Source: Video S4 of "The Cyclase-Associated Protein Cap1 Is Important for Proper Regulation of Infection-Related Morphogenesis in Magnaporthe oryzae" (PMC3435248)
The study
The authors look for proteins that associate with the adenylate cyclase Mac1, which makes cAMP. They delete or truncate one of them, Cap1, test growth and plant infection, and tag it to see where it sits in hyphae, conidia and appressoria (the infection cells formed by germ tubes).

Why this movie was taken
CAP proteins can bind actin, so the authors treated cells with cytochalasin A (CytA), an inhibitor of actin elongation. Conidia expressing Cap1-mCherry (red) were left on a hydrophobic surface for 16 h to form appressoria, then treated with CytA; the matching figure legend says 15 min before examination. A companion movie shows untreated cells. Left: red fluorescence; right: apparently the same field, red merged with transmitted light (DIC). Printed clock HH:MM:SS, 0 to 44 s; 12 frames, so about 4 s apart. Scale bar 5 µm. The exact strain is not stated for this movie.

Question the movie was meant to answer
Where is Cap1 in conidia and appressoria after CytA treatment, and does its distribution change over the recording?

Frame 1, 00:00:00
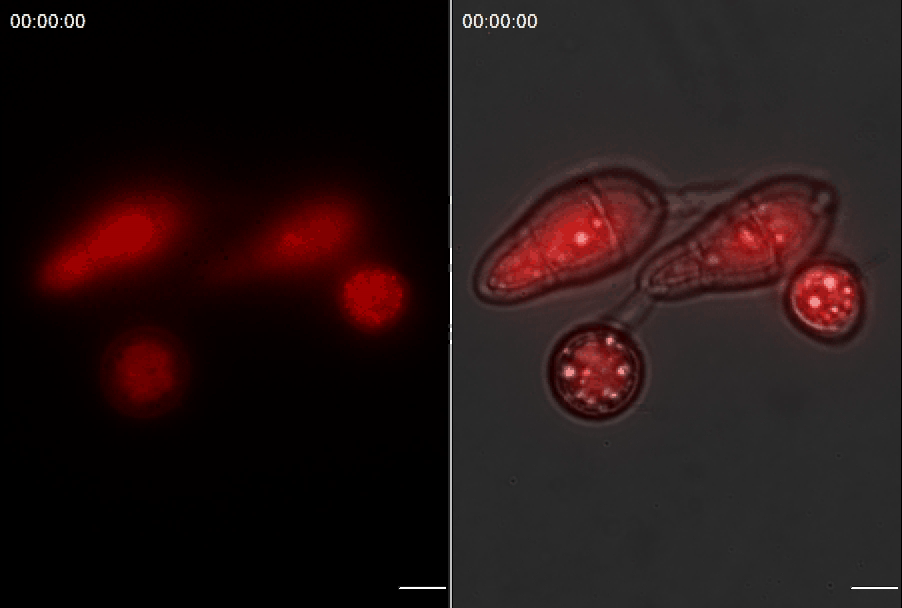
Two conidia of the rice blast fungus, each divided by septa into cells, have germinated on the hydrophobic surface and made appressoria, the round cells that normally build turgor behind a melanised wall to puncture a rice leaf. A germ tube joins the tapered end of one conidium to the darker-rimmed appressorium; the second appressorium lies against that same conidium, and probably belongs to the other one, whose tube seems to pass behind its neighbour.

cAMP made by Mac1 helps trigger this development. In other fungi, CAP proteins bind adenylate cyclase through one end and actin through the other, recycling actin monomers and often gathering at cortical actin patches. Cytochalasin caps growing filament ends, so the treatment asks whether Cap1's position depends on actin.

About 15 minutes into treatment, Cap1-mCherry fills the cytoplasm of conidia and appressoria. The better-focused appressorium has a few faint flecks along its edge, and the darker-rimmed one a small gap near its centre that excludes Cap1. In the untreated companion recording the appressorium is packed with bright puncta, so the smoother pattern here fits Cap1 leaving actin patches, though a different stage or focal level could contribute. The conidia lie out of focus in fluorescence, as the untreated one does, which could hide small patches. Most bright beads in the merge lack matching Cap1 spots, so they are probably refractile lipid bodies.

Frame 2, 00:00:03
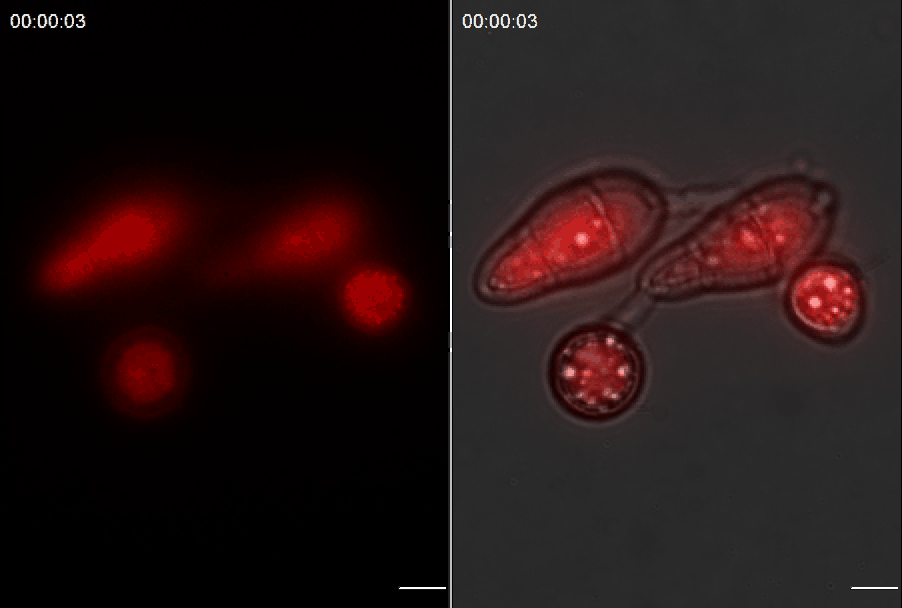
Cap1 keeps the same distribution over these three seconds: Cap1-mCherry still fills the cytoplasm of both conidia and both appressoria, and the faint flecks along the edge of the better-focused appressorium stay where they were. No new spots gather there, and the mottling in the appressoria is largely unchanged, so nothing suggests Cap1 moving between structures.

A steady pattern does not mean the molecules are still. A soluble protein of this size would probably cross an appressorium within seconds, so continual mixing would look just like this. In yeasts, actin patches assemble and disappear over roughly 10 to 20 seconds, so one interval is too short to exclude new patches, or to tell whether the flecks turn over; the rest of the recording is a fairer test.

The bright beads in the appressoria also hold their places, with no obvious streaming. That fits stored lipid bodies, though it cannot be credited to cytochalasin: the untreated recording follows puncta, not comparable large beads.

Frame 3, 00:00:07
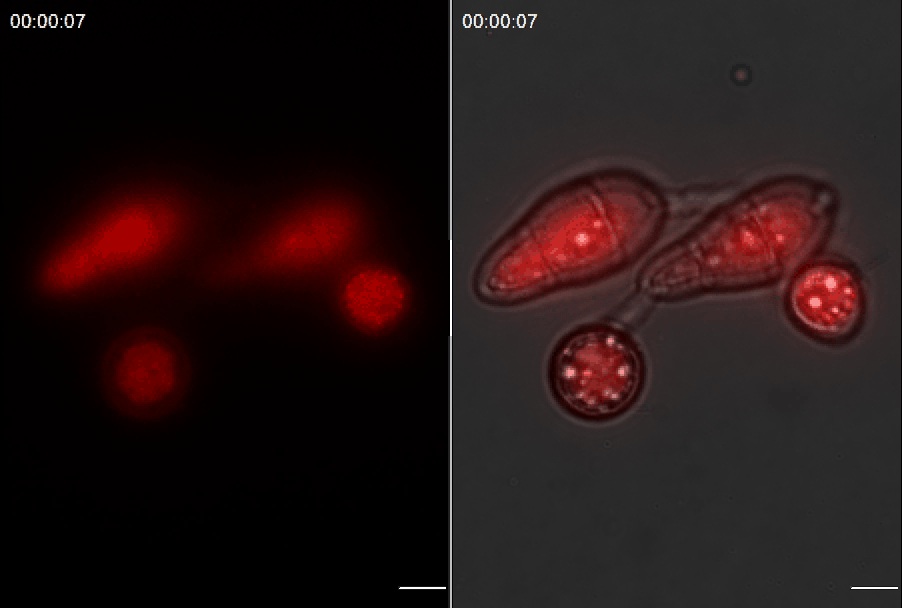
Cap1 has not redistributed over these four seconds: Cap1-mCherry remains diffuse in both conidia and both appressoria, and no patch forms at the cortex of either appressorium. The first conidium's brightest region looks slightly smaller, but a change this slight could be bleaching or flicker, so I would not call it loss of protein.

The steady pattern does show a difference between cells. In the conidium joined to the darker-rimmed appressorium, the tapered cell that bears the germ tube holds much less Cap1 signal than the cells behind it, while the other conidium's tapered end is brighter. A thin cell gives less signal, but this one has probably also sent cytoplasm into its appressorium. In other work on this fungus, conidia are emptied by autophagy and collapse as appressoria mature; these are still plump, so that process looks incomplete. The uneven signal need not involve cytochalasin.

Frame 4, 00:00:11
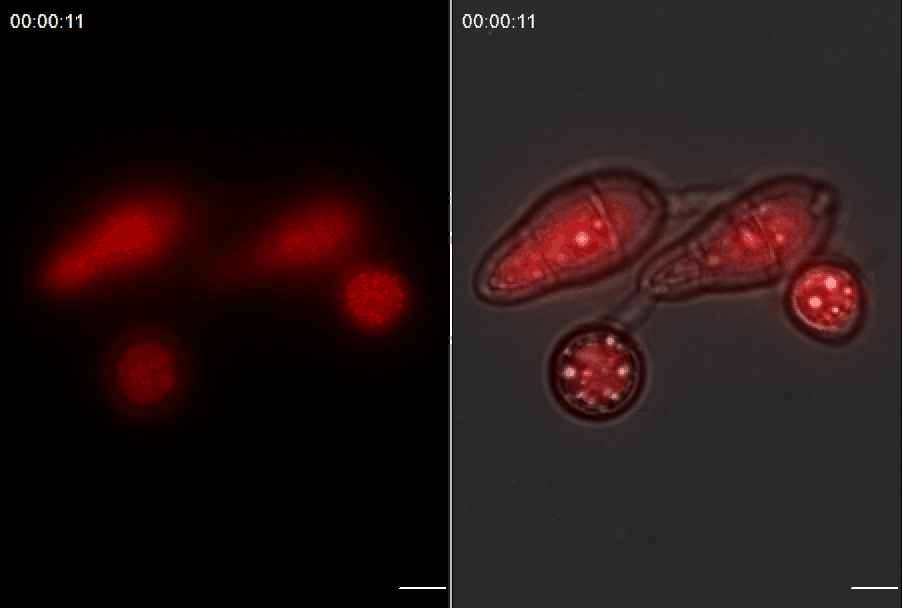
Cap1 remains dispersed through the cytoplasm at 11 seconds, and no new spot has formed at the edge of either appressorium. In the better-focused appressorium, the one lying against the conidium, the faint edge flecks and much of the fine grain keep the pattern they had at the start. This is not how Cap1 behaves in the untreated companion, where the arrangement of puncta in the appressorium is mostly replaced within about 12 seconds. The flecks here are also weaker. They could be Cap1 left at stalled patch sites, or simply cytoplasm squeezed between organelles at the cell edge. The large bright beads have kept their places without a matching Cap1 spot, so Cap1 is not visibly tethered to them.

The two appressoria differ steadily. The darker-rimmed one gives a weaker Cap1 signal, as a central disc inside a fainter outer zone, so its periphery shows no enrichment. Its dark rim suggests a more heavily melanised wall, which could absorb or scatter mCherry light, and beads crowded near the edge could displace cytoplasm. The weaker signal therefore need not mean less Cap1, and neither feature can be attributed to cytochalasin.

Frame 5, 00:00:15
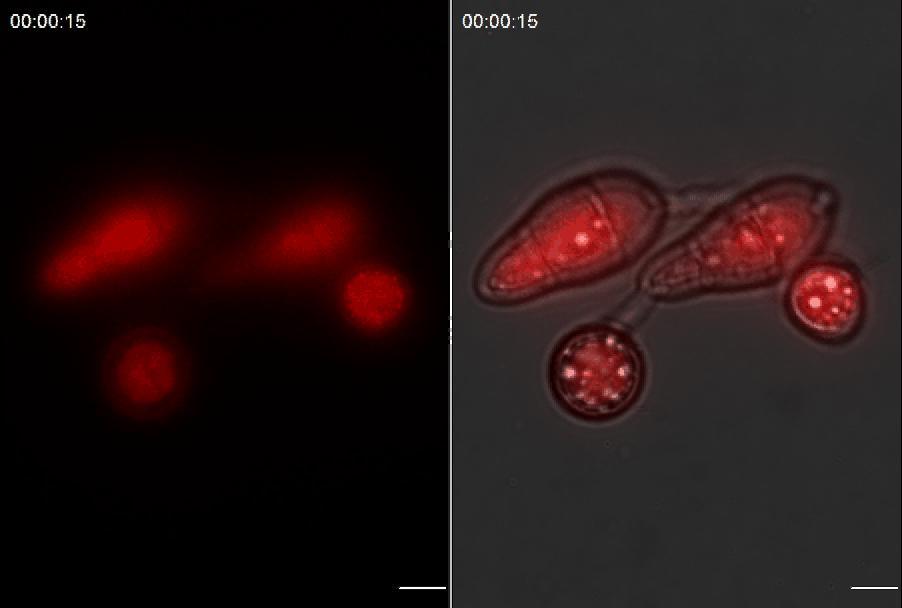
Cap1 is still spread through the cytoplasm of both conidia and both appressoria, with no detectable redistribution at 15 seconds. The darker-rimmed appressorium is slightly unevenly filled. One darker gap near its centre, roughly 0.7 µm across, has kept its place since the first frame, as a stationary small vacuole or lipid body that excludes Cap1 would; the rest of the unevenness is at the level of noise.

This steadiness is what I would expect if the drug acted before filming began. In Aspergillus hyphae, latrunculin, which blocks actin assembly differently, completely depolymerises filaments within 5 minutes [PMC12422587], because existing filaments keep disassembling without replacement. If cytochalasin works comparably fast here, about 15 minutes would be enough for any patch-bound Cap1 to disperse, so the movie would record the settled outcome rather than the release itself. The untreated companion's many puncta support that reading. Focus could still mislead: in this study's top-to-bottom series of Cap1-GFP appressoria, the upper and middle levels look diffuse with a few edge spots, and the many bright spots lie in a low plane.

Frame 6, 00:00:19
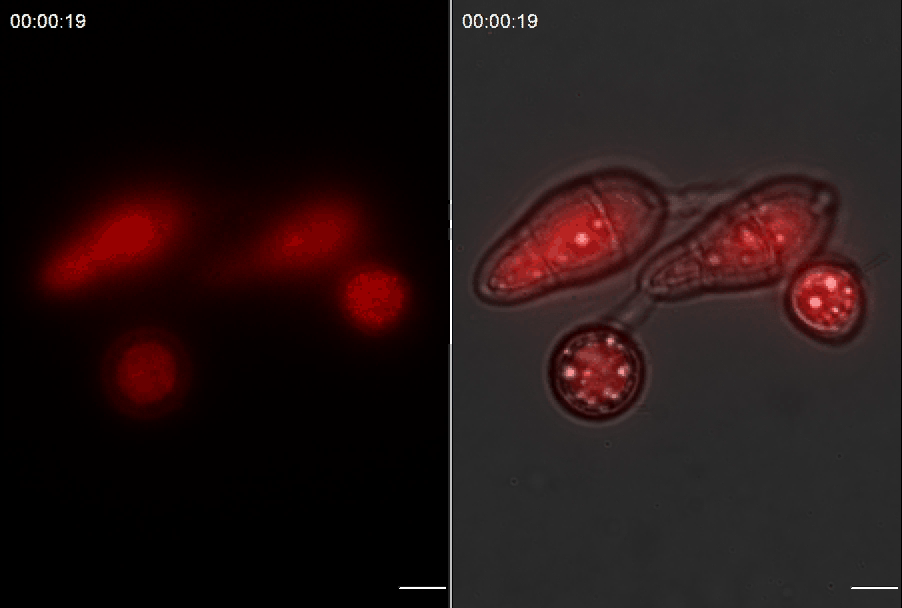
Cap1 stays dispersed through both conidia and both appressoria at 19 seconds, with the same faint flecks at the edge of the better-focused appressorium and no new ones. The darker-rimmed appressorium's small central gap also persists. In the conidium joined to it, a slightly brighter area coincides with an oval refractile body beside a septum and has been there from the start, so it is probably that body's optical effect or pigment, not a Cap1 patch.

The same conidial cell now shows a small refractile inclusion that was faint or out of focus four seconds ago, so this cell's contents are not all fixed in place.

Cap1 spread like this need not have stopped binding actin. CAP proteins in other organisms bind actin monomers, and capping filament ends hinders monomers from joining filaments. Some of this Cap1 may therefore be carrying soluble actin, but the fluorescence cannot distinguish free Cap1 from Cap1 bound to monomers.

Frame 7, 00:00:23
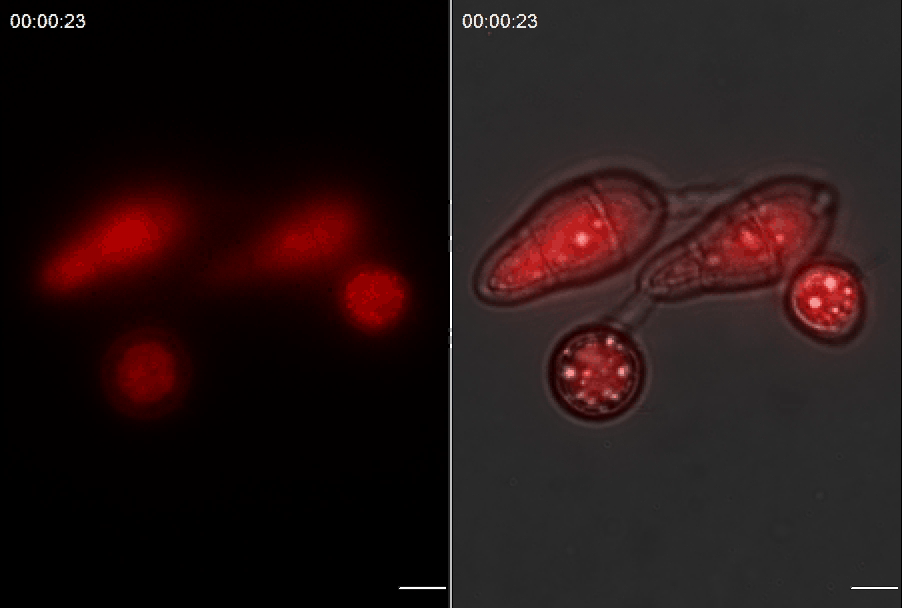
Cap1 remains dispersed in both conidia and both appressoria at 23 seconds, and no new patch has gathered at the edge of either appressorium. The recording now slightly exceeds the 10 to 20 seconds a yeast actin patch usually lasts. If patches here turned over similarly, new ones should have had time to form and old ones to vanish; the better-focused appressorium shows neither, and its faint edge flecks are simply still there. Those flecks are therefore not behaving like live actin patches. The out-of-focus conidia remain a weaker test.

The brighter area inside the conidium joined to the darker-rimmed appressorium persists with the oval refractile body beside that cell's septum.

The small inclusion that appeared in the same cell has moved by about 2 µm, if it is the same one, while the larger beads and the body by the septum stay within about 0.2 µm. Focus or stage drift would have shifted them together, so the inclusion is probably moving by itself. Thermal motion in a fluid pocket or vacuole, or transport on microtubules, could do this without actin.

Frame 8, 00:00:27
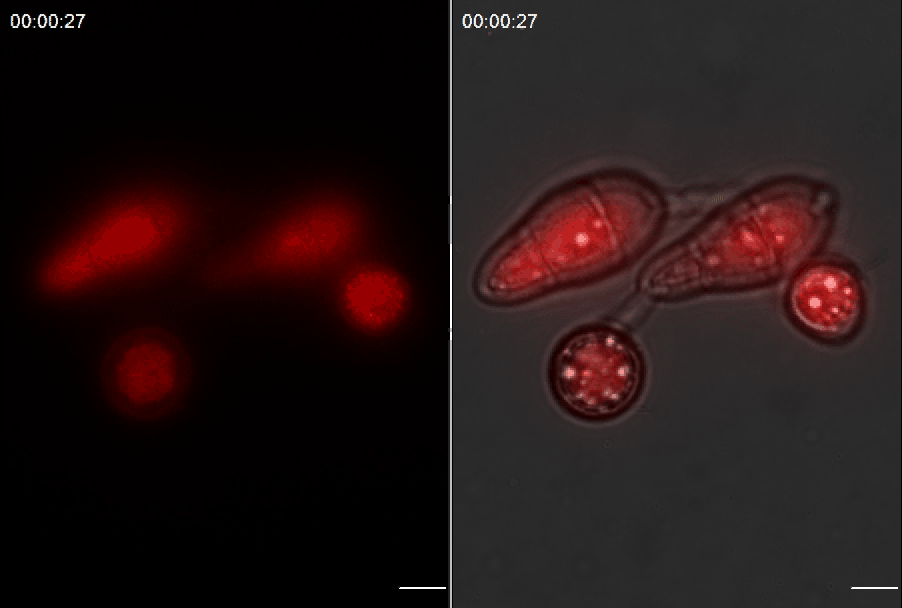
Cap1 stays dispersed in both conidia and both appressoria at 27 seconds, with no new cortical patch. All four cells dim together by about 4 to 6% relative to four seconds earlier, which lamp flicker or display levels explain better than Cap1 loss. A tiny bright point near the lower side of the better-focused appressorium is one of the faint flecks that have been there since the beginning; it has not newly formed.

In the first conidium, a faint dark line crosses the Cap1 signal at the septum bounding the tapered cell, as in earlier frames. A wall interrupting the cytoplasm produces such a gap, and Cap1 is not visibly enriched there. In other fungi, actin rings assemble where septa are being built; these septa look complete, so the lack of Cap1 there probably says little about the drug.

The small inclusion in the other conidium has shifted again, by roughly half a micrometre, so it is still moving.

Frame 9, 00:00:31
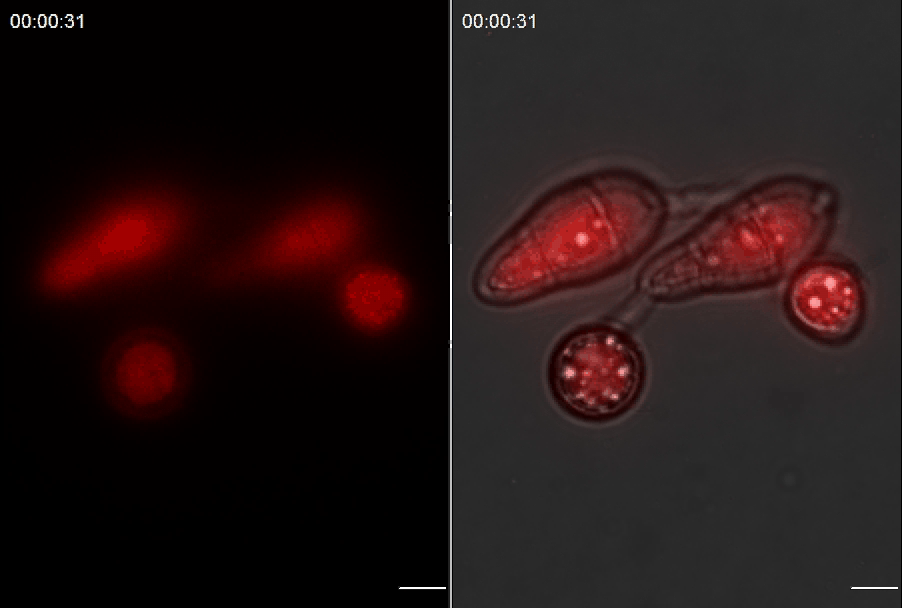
Cap1 stays dispersed in both conidia and both appressoria at 31 seconds, with no new patch at either appressorium's edge. The first conidium's signal grades more smoothly to its peak and the dark line at its septum is shallower, but that line has marked the same place in earlier frames, so it is a real interruption of the cytoplasm by the wall. The small gap near the centre of the darker-rimmed appressorium also stays in place. At about 0.7 µm across, it is probably too small for a nucleus and better suits a lipid body or small vacuole excluding Cap1.

In other work on this fungus, maturing appressoria break down lipid as turgor builds, and later assemble a ring of actin around the pore at their base. Many separate beads remain here, so if they are lipid, those reserves are not yet used up. Cap1 forms no visible ring either, but the cells may be too young, the focus may miss the base, or the drug may prevent one.

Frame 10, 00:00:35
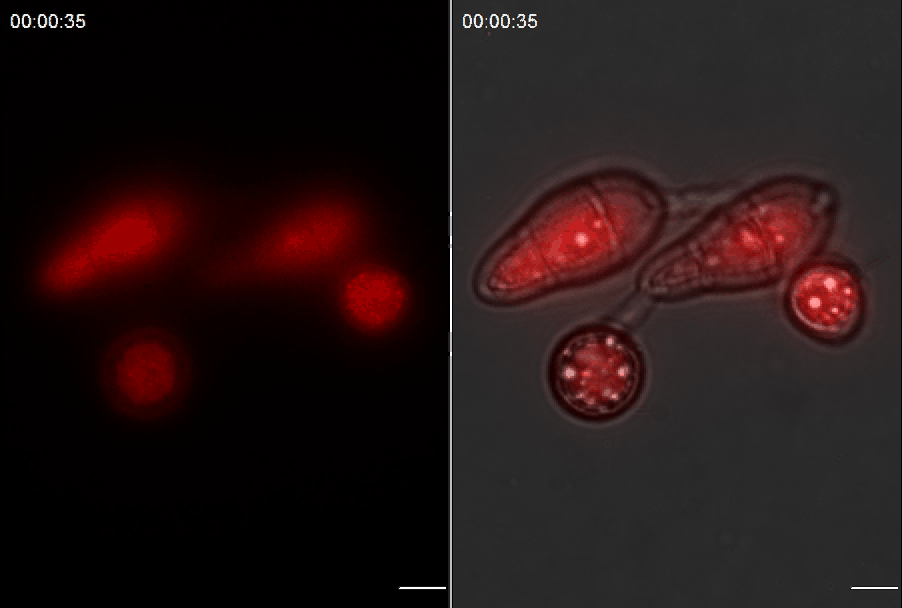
Cap1 remains dispersed in both conidia and both appressoria at 35 seconds, and no new patch gathers at either appressorium's edge. All four cells still hold more than 97% of their starting signal, so there is little loss of Cap1 so far. The small gap in the darker-rimmed appressorium is less obvious by eye but keeps its place and depth, which supports a fixed inclusion. The slightly brighter area in the second conidium still sits over the oval body beside its septum.

The retained signal suggests these cells have intact membranes, because badly leaking cells would probably lose soluble protein. Diffuse fluorescence could also include mCherry clipped from Cap1. Free mCherry readily enters nuclei, whereas the larger fusion might be excluded, but neither appressorium shows a clear nucleus-sized bright or dark zone, and out-of-focus cytoplasm could mask one. A protein blot would be needed to settle whether the tag is intact.

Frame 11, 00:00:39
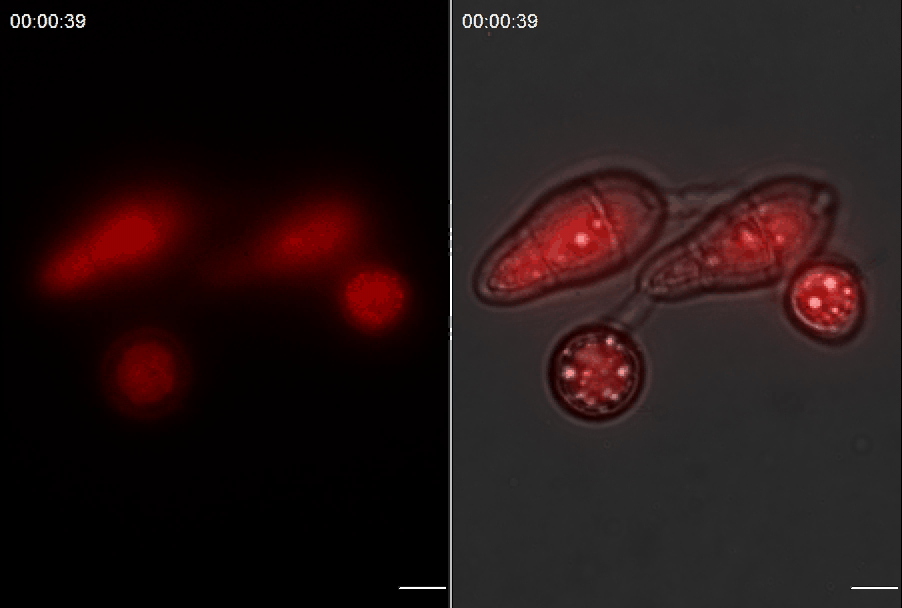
Cap1 stays dispersed through both conidia and both appressoria at 39 seconds, with no new patch or ring at either appressorium's edge; the better-focused one keeps its few faint, fixed flecks. Signal is about 5 to 6% below its starting level in all four cells together, which fits slow bleaching or lamp change rather than Cap1 moving. The small gap near the centre of the darker-rimmed appressorium is still in place, as a fixed inclusion excluding Cap1 would be.

The pattern also bears on Cap1's other partner. In budding yeast, adenylate cyclase associates with membranes, where Ras activates it. If Mac1 does the same here, Cap1 bound to it should lie partly at the plasma membrane, yet no continuous bright rim appears. Perhaps only a small share of Cap1 is bound to Mac1 at any moment, too little to stand out against the cytoplasmic pool; diffuse Cap1 therefore does not mean that cAMP signalling has stopped.

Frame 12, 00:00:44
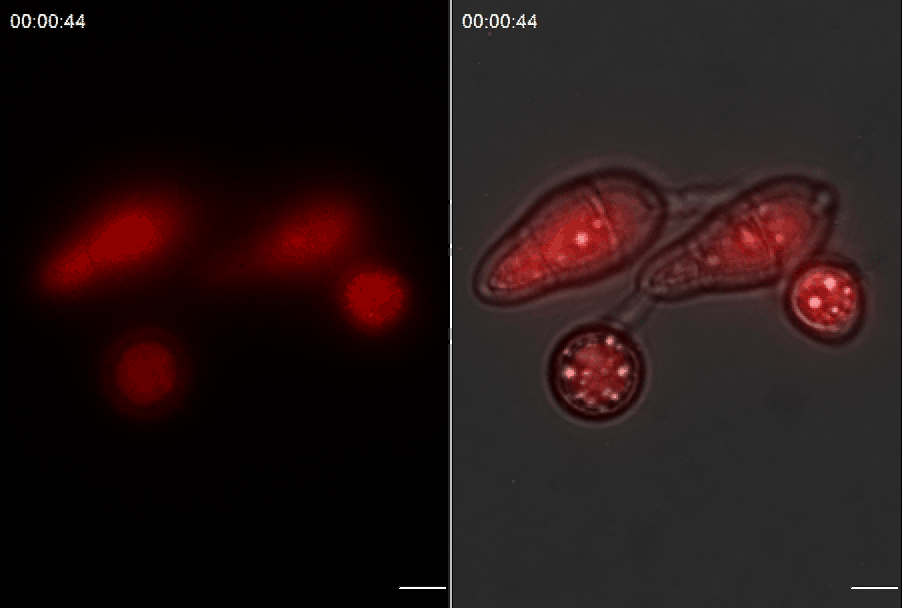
Cap1 ends the recording as it began, dispersed through both conidia and both appressoria, with no new cortical patch or ring in either appressorium at 44 seconds. Signal has fallen by about 7 to 9% in all four cells alike, probably by bleaching. The film now spans at least two yeast actin-patch lifetimes, yet the faint edge flecks of the better-focused appressorium are the same ones seen at the start. In the untreated companion, bright puncta fill the appressorium and their arrangement is wholly replaced within about 20 seconds. The treated cells therefore lack both the brightness and the turnover of those puncta. The small gap in the darker-rimmed appressorium and the large bright beads have held their places.

In budding yeast, the part of CAP that binds SH3 proteins such as Abp1 is needed for it to reach patches [PMC7543520]. If the fungus works similarly, losing patches would remove Cap1's anchor even if Cap1 barely binds filaments itself. Diffuse Cap1 after cytochalasin would then show dependence on actin structures, not direct binding. The companion shows only one untreated appressorium, so matched stage and focus, and an actin marker to confirm that the drug worked, are still needed.

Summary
On a hydrophobic surface, rice blast conidia germinate and form appressoria, a step promoted by cAMP from Mac1. Cap1 associates with Mac1; in other fungi, CAP proteins also recycle actin monomers and often gather at cortical actin patches. Cytochalasin A caps growing filament ends, so it tests whether Cap1's position needs actin assembly.

At 0 s, already about 15 minutes into treatment according to the legend, Cap1-mCherry filled the cytoplasm of two conidia and two appressoria. It stayed dispersed through 44 s, with no new patch, ring or continuous bright rim in either appressorium. The better-focused appressorium kept a few faint flecks along its edge in the same places throughout. Signal flickered and declined by about 7 to 9% in all four cells alike, probably by bleaching. A gap of about 0.7 µm in the darker-rimmed appressorium stayed fixed, so it is probably a small organelle or lipid body. The large refractile beads, probably lipid bodies, stayed in place, while one small inclusion in a conidium moved by about 2 µm around 19 to 23 s. The movie probably records the settled state after treatment; any release of Cap1 from actin would have come earlier.

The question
After cytochalasin A, Cap1 is mainly diffuse in the cytoplasm of conidia and appressoria, and its distribution does not detectably change from 0 to 44 s. In the untreated companion movie, one appressorium is packed with bright puncta whose arrangement is replaced within about 20 s; the treated appressoria have neither such bright puncta nor that turnover. This supports a need for actin assembly, most clearly in the better-focused appressorium. The answer is weak for the conidia, which are blurred with and without the drug, and for the dim darker-rimmed appressorium. It is not proof: filming began after treatment, the untreated cell is single and its stage may differ, and focus matters. In the study's top-to-bottom series of Cap1-GFP appressoria, upper and middle planes look diffuse with a few edge spots, whereas a low plane is full of bright ones; one out-of-pattern frame of the untreated movie also looks nearly smooth. In the study's treated hypha, Cap1-GFP puncta are still present, so the drug does not disperse Cap1 in every cell. Optical sections of matched cells and an actin marker would settle it.

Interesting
1. The edge flecks in the better-focused appressorium do not turn over. They may be Cap1 at stalled patch sites, or cytoplasm between crowded organelles. Their persistence is clear, their identity a guess. Two-colour imaging with an endocytic coat marker and an actin marker would test it.

2. The tapered cell bearing the germ tube to the darker-rimmed appressorium holds little Cap1 signal, and the tube shows little too; the corresponding cell in the untreated companion is not dim relative to the rest of its conidium. This cell may have emptied into its appressorium. The difference is clear, the cause uncertain, because thin or defocused cells give less signal. Free cytoplasmic mCherry, optical sections and an autophagy mutant would test it.

3. The two appressoria differ: the darker-rimmed one has weaker Cap1 signal, a fainter outer zone and many beads near its edge. They may be at different maturation stages, or melanin may block light. I am confident of the difference, not the cause. Time-lapse from germination, with and without a melanin inhibitor, would separate these.

4. The larger beads hold their places for 44 s, to within about 0.2 µm, while a small inclusion in one conidium moves. Crowding or anchoring could restrain the beads, or they may need actin to move; the inclusion may drift freely or use microtubules. A lipid dye and tracking in untreated, cytochalasin-treated and microtubule-inhibited cells would test this.

